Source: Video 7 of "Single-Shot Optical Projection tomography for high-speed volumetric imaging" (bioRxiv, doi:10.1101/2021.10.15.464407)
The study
The authors build an optical projection tomography system in which four cameras record eight views of a sample at once, without rotating it. Each set of views is computed into one 3D volume.

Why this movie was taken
It tests the system on a live, moving animal. A 4-day-old wild-type zebrafish embryo, not anaesthetised, is in a tube wider than the imaged volume (5 mm inner diameter in the text, 1 cm in the legend). There is no fluorescent marker: contrast is absorption of transmitted light, inverted so brighter means more absorbing. Colour shows depth, not a label: blue/purple near 0 µm, through red and yellow to white towards 1500 µm. There is one panel; the white box outlines the rendered volume. Volumes are 16 ms apart (5 ms exposure); the clock is upper left. Scale bar length is unsure (100 or 1000 µm in related legends). Undersampling can leave streaks, and out-of-view parts are cut off.

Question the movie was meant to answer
How do the position, orientation and shape of the embryo in the imaged volume change over time, if at all?

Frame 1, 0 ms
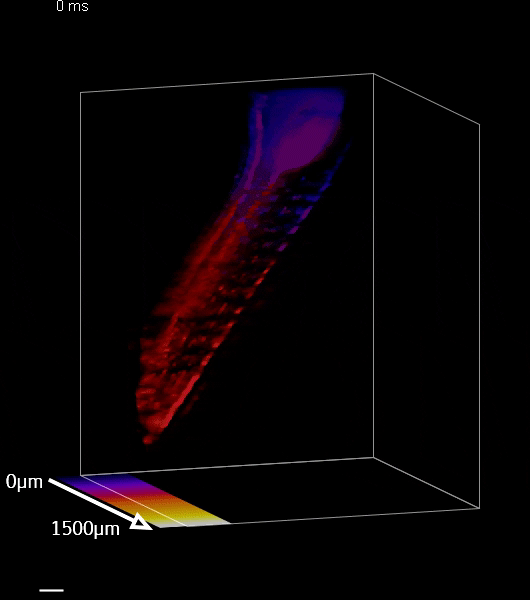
The animal is a 4-day-old zebrafish larva, awake and free to move in a tube. Its trunk and tail form a flexible beam: the notochord resists shortening, while segmented muscle blocks on either side contract under spinal motor neuron control. At 4–5 days, larvae generally switch to short swimming episodes of hundreds of milliseconds separated by glides, with left-right tail beats at roughly 20–40 per second [PMC7029186]. Volumes every 16 ms should therefore reveal turns or posture changes, but will sample a fast beat only coarsely. The test is whether the body swims, bends, rolls or simply drifts.

Without a label, dense tissue and pigment supply the contrast. The broad, strongly absorbing mass is very probably the yolk and belly region, with the head cut off beyond the volume. The trunk runs back from it, but its far end is probably cut by the edge of the volume too, because the pigment rows are still well apart where they stop; this is not necessarily the tail tip. The beaded line along one edge is probably the dorsal row of melanophores, and the more continuous line leading back from the belly the ventral pigment and yolk extension, though undersampling may add breaks and cross-streaks.

The larva now lies obliquely, its anterior end at shallower depth values and its trunk deeper, with a gentle bend where the trunk leaves the belly. That bend could be active muscle contraction or resting posture; one volume cannot distinguish them.

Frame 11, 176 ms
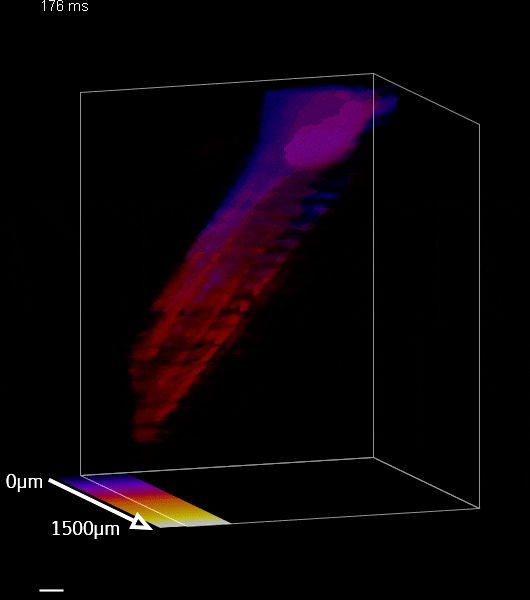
The larva first drifts and rolls slowly, then abruptly moves much faster, probably as its axial muscles start a swimming or turning movement. Up to 160 ms, the belly region shifts gradually sideways and parts of it lie deeper, while the far end of the visible trunk stays almost in place. Two parallel trunk lines, perhaps ventral pigment stripes, become easier to separate, as expected if the body slowly rolls about its long axis. The bend behind the belly lasts throughout this phase, far longer than a typical larval tail beat, so it was more likely held posture than a passing swimming bend.

By 176 ms, the front half of the trunk has moved to shallower depth, its bend looks smoother, and the fine lines are smeared, probably by motion during the 5 ms exposure. Such a sudden change between one volume and the next, 16 ms apart, suggests motor neurons driving muscle contraction rather than continued drift, although a jolt of water remains possible. No alternating beat is visible yet.

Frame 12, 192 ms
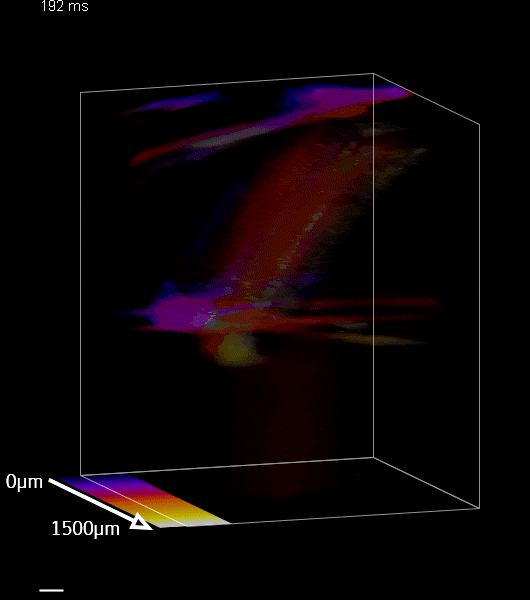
The larva has very probably started a fast, large-amplitude movement, completing the step from slow drift to active swimming or turning. Within one 16 ms interval the sharp trunk and its pigment rows have left their former place. What replaces them is a broad, faint blur along roughly the old body axis, a compact mass and long flat streaks. These shapes are mostly reconstruction error: in the authors' other rendering of this same volume almost nothing remains but two small scraps. The body was therefore probably moving too fast for eight views and a 5 ms exposure to place it, and its posture at this instant is unknown.

In other work on 5-day-old larvae, a C-shaped escape bend forms in about 11 ms [PMC11930232], when motor neurons fire the muscle blocks along one side almost together and the notochord turns their shortening into curvature. This speed fits such a bend, and makes the water jolt I allowed for less likely, but no trigger or clear C shape is visible, so an escape is only a guess.

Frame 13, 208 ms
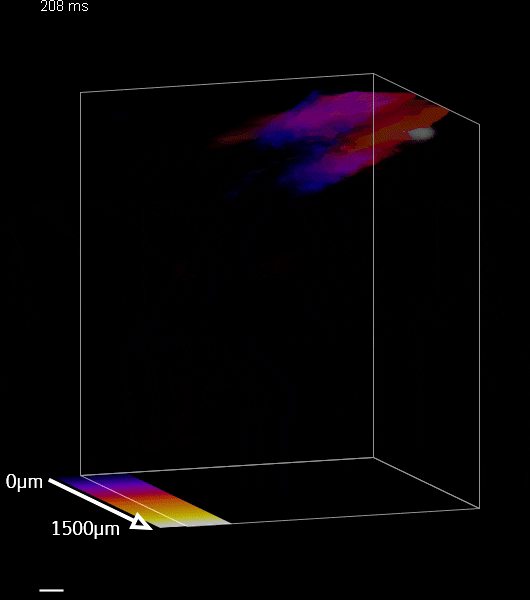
The larva has now moved most of its visible body out of the imaged volume, so the sudden movement has led to a large displacement. The sharp trunk that filled the volume at 176 ms is gone. Smeared tissue remains only at the end of the volume where the belly and front of the trunk had been, so the body probably left headward, or swung there. This is far too fast for the earlier drift and fits strong contraction of the axial muscles.

Two actions could clear the volume: a tail stroke pushing on the water and driving the animal forward, or a tight bend carrying the trunk up beside the head. In other work, a larval fast start does both in turn: a C-bend, then a strong counter-bend and swimming [PMC3281131]. The remnant's two side-by-side lobes are probably the two edges of one body, belly side and dorsal pigment row: in the authors' other rendering of this volume they appear as a dense mass with a separate thin line alongside it. They are therefore weak evidence for a fold. No alternating beat was captured, and the trigger remains unknown.

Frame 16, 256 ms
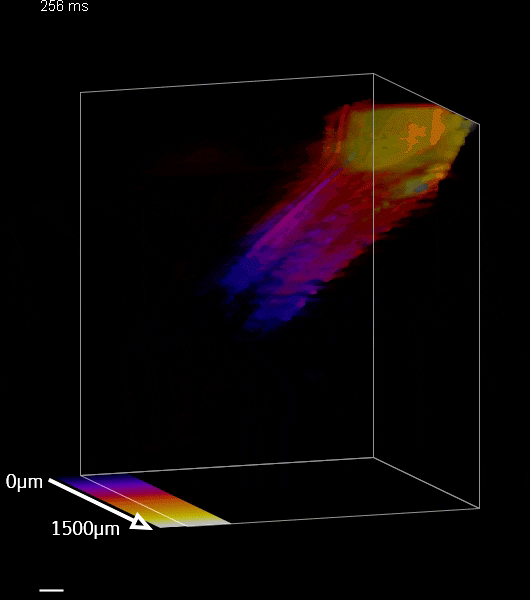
The larva brings a large part of its body back into the volume and ends up facing a new way, so the bout has turned it rather than only carried it off. At 224 ms a faint, streaked length of trunk reaches in at shallow depth. In the authors' other rendering it is clearly arched, with its beaded dorsal row and its belly edge both curving, so the body is bent at this moment. By 240 ms a broad, dense mass shows deeper, and by 256 ms more trunk extends from it towards shallow depth. Pigment rows lead back from the mass, so it is very probably the yolk and belly rather than the head, and the body's slope is now reversed from the start, when the trunk lay deeper.

The two lobes seen at 208 ms continue into the two edges of this trunk, so they were one body seen in part. A bend followed by straightening fits this return better than a simple headward exit. In other work, a counter-bend follows the first larval bend as muscle on the opposite side contracts, but the sides cannot be told apart here. The fine trunk line, probably pigment, is sharp again at 256 ms, suggesting slower motion during that exposure. The missing tail may be cut off at the shallow face.

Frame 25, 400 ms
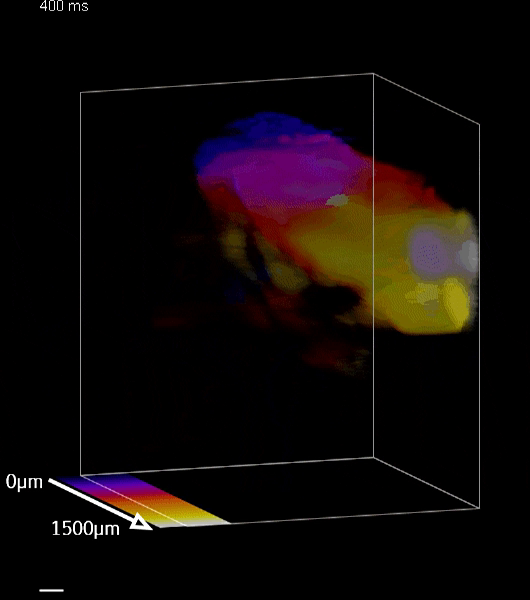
The larva all but stops after its turn, then makes a second fast movement, as expected of swimming in bouts separated by pauses. From 256 to 368 ms it keeps its new heading, with only slow drift, slight deepening of the dense mass and perhaps a small roll. The beaded lines along the trunk, probably melanophore rows, sharpen, and no tail beat is visible. The trunk runs along one side of the mass, which fits yolk and belly and supports the reversed slope.

Between 368 and 400 ms the body swings again: by 384 ms the striped trunk blurs and shortens in view, and by 400 ms a broad, smooth body spans shallow to deep. Renewed axial muscle contraction is the likeliest cause, since drift was far slower. In the authors' other renderings of the 400 ms volume, beaded pigment rows run out at the shallow end, and a rounded lobe sits beyond a narrowing at the deep end. The head is therefore probably now at the deep end, while the shallow end is trunk leaving the volume. Fainter tissue beside it may be a curled tail or streaks, so the bend's direction remains unknown.

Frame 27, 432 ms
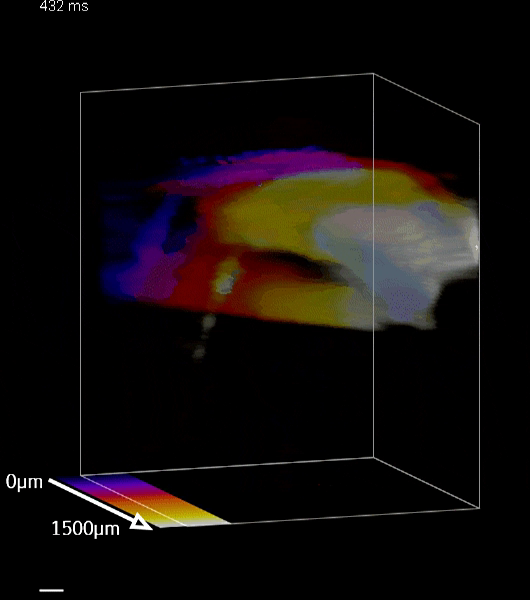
The larva is still in its second fast movement, with axial muscle presumably still driving the body, but whether it folds into a tight bend is uncertain. At 416 ms the broad body still slopes from shallow to deep, and a faint limb seems to turn back beside its shallow end. By 432 ms the body has flattened and a second band runs alongside it, joined at the shallow end and meeting it again at depth around a dark gap. A tail curled back beside trunk and belly would make this shape.

Two things argue for caution. The authors' other renderings show one unbranched body at 416 ms, with trunk, belly and a lobe beyond, and at 432 ms only flat parallel patches with the dotted pigment row still above them. Flat, parallel bands are also what fast motion would leave when few views are combined, so the closed loop may be largely a reconstruction error. What is firm is the speed: the body changes within 16 ms, far faster than the earlier drift. Neither the bend's direction nor an alternating beat can be read.

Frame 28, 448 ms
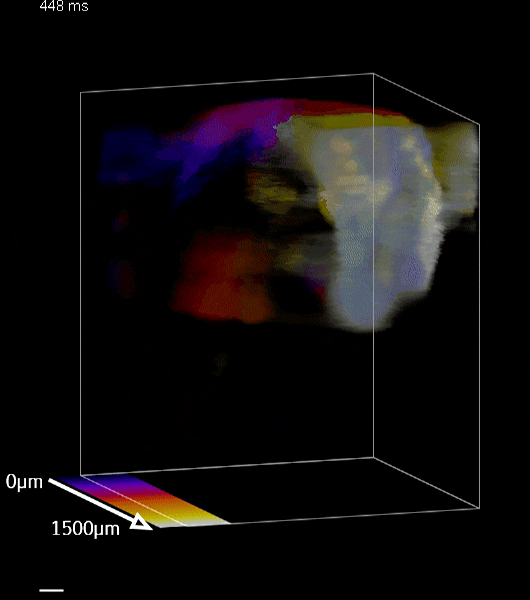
The larva is still in its second fast movement and has swung or re-bent again within 16 ms, presumably because its axial muscles are still driving the trunk. The broad body that sloped from shallow to deep is gone. Dense tissue, probably the belly, now stands across the deep end of the volume, roughly at right angles to that slope, and a thin arch links its upper end to faint tissue at shallow depth.

The arch is probably real trunk: in the authors' time-coded rendering of this volume, a faint beaded line curves away from the dense body, as a pigment row on a bent trunk or tail would. This is the best evidence so far for a bend in this movement. The band I read as a possible curled tail has broken up, leaving an isolated mid-depth block, so the closed loop was probably partly a reconstruction error; a body cannot really be in pieces. In other work, an opposite-side contraction follows the first bend at about this speed, but a counter-bend is only a guess here. The spots in the deep mass could be pigment.

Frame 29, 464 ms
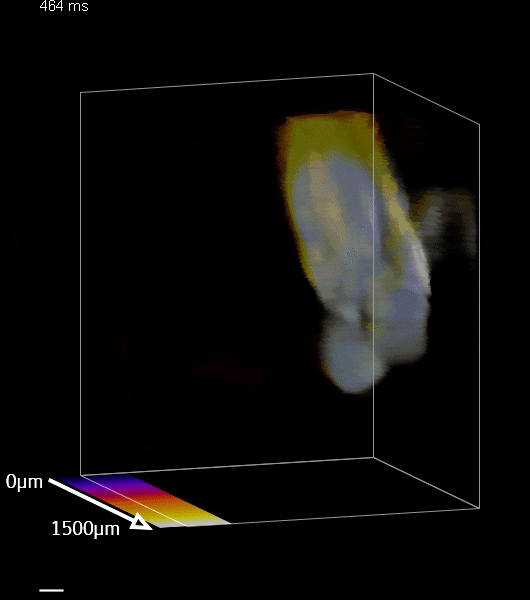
The larva is still carrying out its second fast movement: within 16 ms its dense front part shifts lengthwise and tilts, and the bend seems to open or sweep out of view. All the shallow tissue, including the thin arch and the isolated mid-depth block, is gone. What remains is one compact, elongated mass at the deep end, reaching farther along its own axis than before. An uncurling tail that leaves the volume would do this as axial muscle on the bent side relaxes or the opposite side contracts, but reconstruction errors that vanish as motion slows would look similar.

Clearer edges and lengthwise stripes suggest less blur than at 448 ms. The mass ends in two rounded lobes. In the authors' other rendering of this volume, an oval belly lies beside a separate dorsal pigment row, with a rounded lobe just beyond the belly. That keeps the yolk-and-belly reading for the main mass and makes the outer lobe probably head tissue, perhaps an eye. The opposite end, where trunk should follow, is cut off, so the head probably points toward the deep, lobed end.

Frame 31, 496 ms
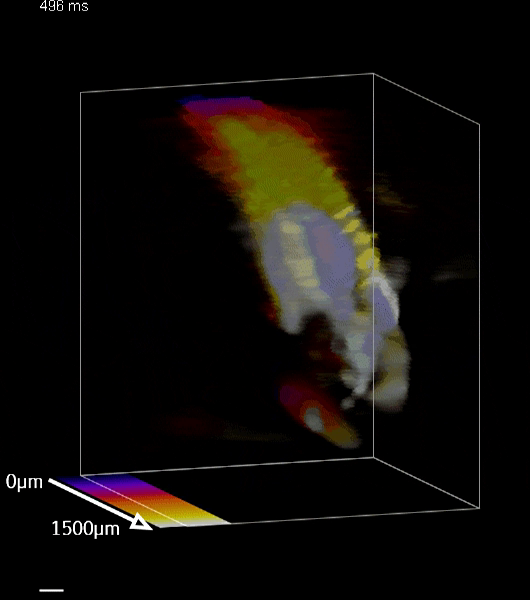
The larva keeps swinging as its second movement begins to lose speed, probably because axial muscle drive fades and water drag brakes the body. The largest change comes by 480 ms: the body tilts, and its upper part, the trunk behind the belly, reaches from the deep end toward shallower depth. By 496 ms the body keeps much the same outline but is still sliding in the same direction, so it has not settled.

The beaded row along one flank and the blocks inside the mass are now crisp, as slower motion allows. The row is very probably the dorsal line of melanophores, since it lies on the side away from the belly; the blocks could be pigment or segmented muscle. The smooth oval around the blocks is probably where the volume's deep face slices through the belly.

The rounded lobe beyond the belly has given way to a forked gap, as the deep face cuts off more of the front of the body. The separate piece beyond the gap, kept in both volumes, lies on the head side of the belly. It is therefore more likely head tissue or streak artefact than tail.

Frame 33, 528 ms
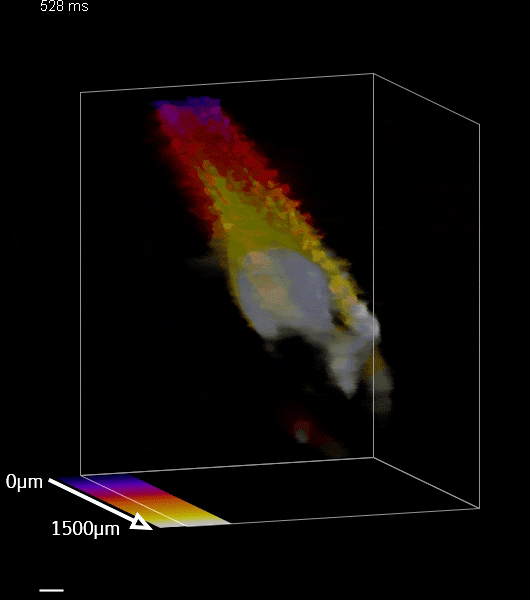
The larva unbends, tips further along the depth axis and gradually comes to a stop, so its second movement is ending. Most of the change is done by 512 ms: the curved flank straightens, the body narrows, and the dense belly slides toward its deep end. By 528 ms a smaller slide follows, bringing the far end of the trunk to the shallow face, where it is cut off. Fading contraction on the bent side would let the notochord and trunk spring straight; a weak opposite-side contraction could do the same, and a roll could add to the narrowing.

The slice at the deep face becomes rounder, as expected if the body now crosses that face less obliquely. Rows of small spots, very probably melanophores, are resolved along much of the trunk, consistent with slow motion. The separate piece on the head side fades almost away, which favours streak artefact, though head tissue leaving the volume remains possible.

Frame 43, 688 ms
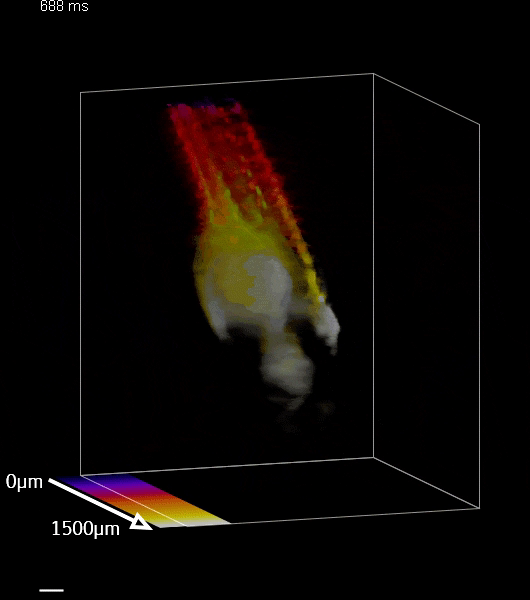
The larva is now between movements: its axial muscles drive no visible bend or tail beat, and the straight trunk only turns slowly, much as it did during the first pause. A last small shift by 560 ms takes most of the tissue out of the shallowest depths. After that, the animal gradually swings its long axis over about 100 ms, probably carried by leftover momentum and water flow, although weak fin strokes could not be seen here.

The belly region also widens in view and the beaded flank row separates from it, suggesting a slow roll about the long axis. Several rows of spots keep their arrangement as the body turns, which strengthens the melanophore reading over streak artefact.

The lobe beyond the belly persists and becomes more distinct, so it is more likely real tissue, perhaps part of the head, than a reconstruction error. The faint piece beside it fades, as an artefact or cut-off tissue would.

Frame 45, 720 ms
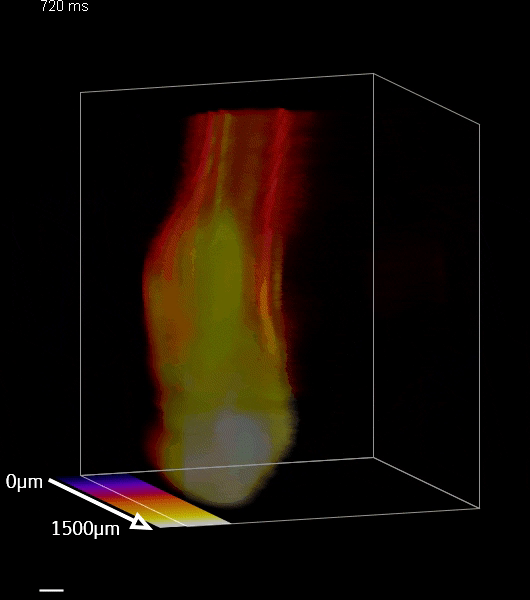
The larva starts a third fast movement after its pause, and this one looks partly like a forward surge as axial muscle contraction resumes. At 704 ms the spots blur and the trunk bows: its front keeps its heading while its rear end bends away toward shallower depth, a bend that is clearer in the authors' other renderings of this volume. Bending of a trunk that was straight 16 ms earlier is direct evidence of muscle shortening along one side rather than drift. A curved mid-depth band also appears beside the lobe beyond the belly. It lies on the head side, so it is more likely head tissue or a reconstruction error than the tail.

By 720 ms the body has swung to lie more across the depth axis, so a longer, broader stretch of it fits in the volume. Trunk, swollen belly, a slight narrowing and a blunt rounded end now follow in order, so that end is very probably the head. The belly has shifted headward, which fits tail thrust. The spot rows are drawn into lengthwise lines, suggesting motion along the body's own axis during the exposure. No alternating beat is resolved.

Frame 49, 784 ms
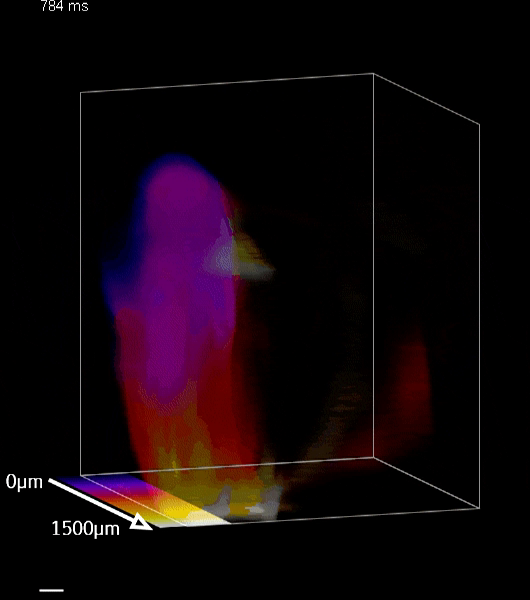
The larva turns its third movement into a forward surge, then makes a very fast turn, both probably driven by axial muscle. From 720 to 768 ms the wide front region slides headward until it reaches the edge of the volume, drawing more striped trunk in behind it. That strengthens the tail-thrust reading.

The head end also swings from deep at 720 ms to shallow at 736 ms, and partly deep again by 768 ms as the trunk's rear tilts toward shallow depth. The authors' other renderings show the same swing, the head moving from one side to the other within 16 ms. Thrust strokes on alternate sides make the head yaw like this, so it is the best hint so far of left-right muscle alternation, though 16 ms sampling and body roll leave it unproven.

By 784 ms the striped trunk has given way to a blurred body whose rounded shallow end faces the opposite way. In the other renderings the 768 ms body curves in a C, and at 784 ms a blunt head, a neck, the belly and a narrowing trunk follow in order from that end. The larva has therefore very probably turned through a large angle by a tight body bend. The faint far-side band and the detached deep wedge are absent there, so both are probably reconstruction errors.

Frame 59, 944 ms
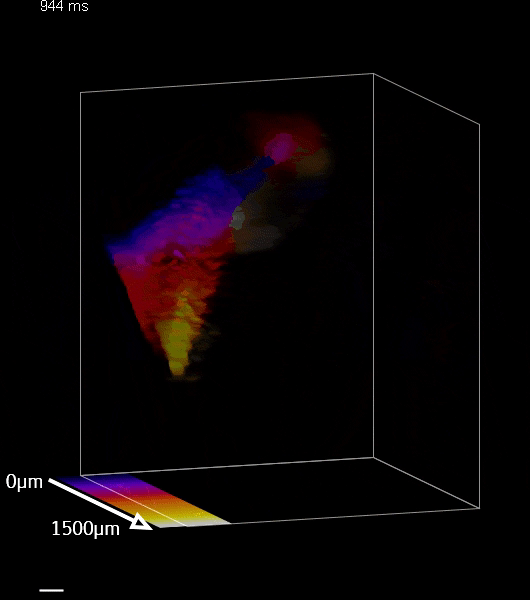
The larva carries its third movement through several more rapid posture changes, then slows from about 912 ms, probably as axial muscle drive fades and water drag brakes it. By 800 ms the head and belly have passed out of view beyond the shallow end, leaving a single, lengthwise-striped trunk that reaches deep, as a headward swim or turn would. At 816 ms the trunk looks short, with two deep prongs that are probably the ends of its pigment rows, and separate tissue arches over its shallow end; at 832 ms the longer, gently curved trunk is back. The far-side piece goes after 816 ms, so it was probably not lasting body.

The trunk then alternates: it forms a wedge reaching very deep at 848 and again at 896 ms, and is short at 864–880 and at 912 ms. Deep extensions about 48 ms apart lie near the slow end of the 20–40 per second tail rhythm reported at this age [PMC7029186]. Two cycles sampled every 16 ms, with cropping, roll and brightness flicker, cannot establish a beat.

From 912 to 944 ms the posture changes less and less. The lobe beyond the wedge is present from 848 ms, so it is probably real tissue, perhaps head or curled tail. The wedge's straight edge may be a cropping boundary, so its point is not necessarily the tail tip.

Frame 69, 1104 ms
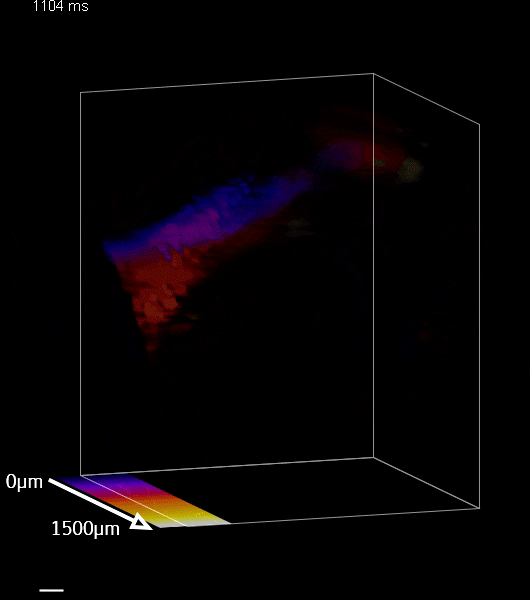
The larva spends most of this interval in another pause, with no visible tail beat, while its body slowly turns and rolls or drifts partly out of the volume. From 944 to 1072 ms the wedge's deep point steadily retreats toward mid-depth and the visible trunk narrows, while the cropped straight edge stays nearly in place. This pace fits leftover momentum and water flow more than axial muscle contraction. The retreating point also supports my caution that it was a cropping effect, not the tail tip. The overall dimming need not mean a tissue change, because brightness also flickers between volumes.

Between 1072 and 1104 ms the body changes faster: the trunk's shallow side lengthens toward the separate lobe, which moves farther out and stretches deeper. The near join strengthens the idea that the lobe belongs to the larva, as head or tail. A weak bend from renewed muscle drive could do this, but so could roll bringing more tissue into view. The rounded spots, probably melanophores, remain distinct, so any such movement is still gentle.

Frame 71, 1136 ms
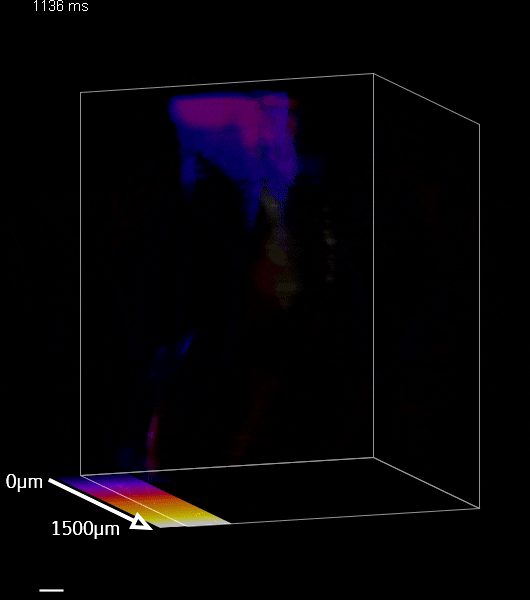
The larva breaks its pause with a fourth fast movement, most likely as motor neurons again drive strong axial muscle contraction. By 1120 ms the trunk has swung to a much steeper heading, lies mostly at shallow depth and meets the lobe at a sharp angle, with dense tissue very deep beside the join. The slight lengthening at 1104 ms may therefore have been this movement's onset. The deep mass is a compact, dense body part in the authors' other renderings too, with the beaded row trailing from it, so it is probably belly or head joined to this trunk rather than a chance overlap.

Regular stripes slant across the trunk at 1120 ms. They could be melanophores smeared by a sideways sweep, unlike the lengthwise smear of the earlier surge, or segmented muscle blocks.

By 1136 ms the long shallow trunk is gone, leaving a blurred, two-pronged mass cut off at one edge of the volume, with faint fragments at depth. Seen from the other viewpoint, the mass is broad and belly-like and pigment rows run down from it, so the trunk has probably swung deep rather than left altogether. The larva has made another large turn, but its exact bend cannot be read.

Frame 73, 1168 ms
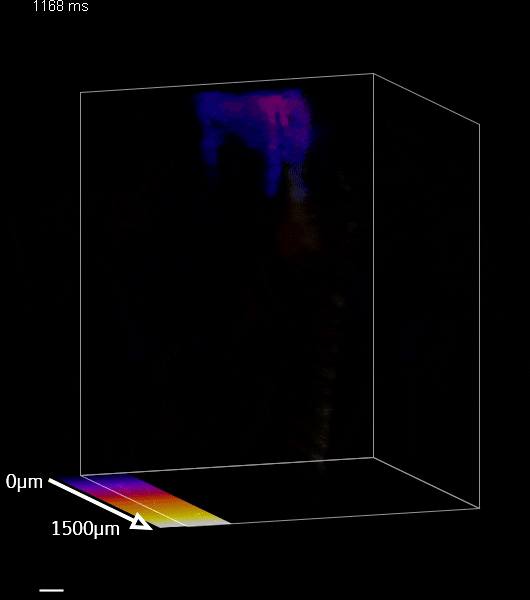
The larva's fourth movement slows into a brief lull, with most of its body near or beyond the edge of the volume, probably as axial muscle drive fades and water drag brakes it. Most of the change comes by 1152 ms: the mass at the volume's edge shrinks, its densest part narrows, and the shallow fragments far from it vanish. By 1168 ms the remnant only shifts slightly sideways and keeps its outline.

The two prongs persist and look sharper at slower speed, which favours real tissue over pure blur. In the authors' other rendering they belong to a belly-like mass with side flaps, so they are probably parts of the front trunk and belly rather than a folded tail.

A faint beaded row at great depth, hinted at by 1136 ms, is longer by 1152 ms and still present. From the other viewpoint beaded rows hang from the mass itself, so this row is more likely melanophores along a trunk that runs deep, close to the volume's edge, than reconstruction artefact. The larva has therefore not simply lunged away: its trunk still lies partly inside.

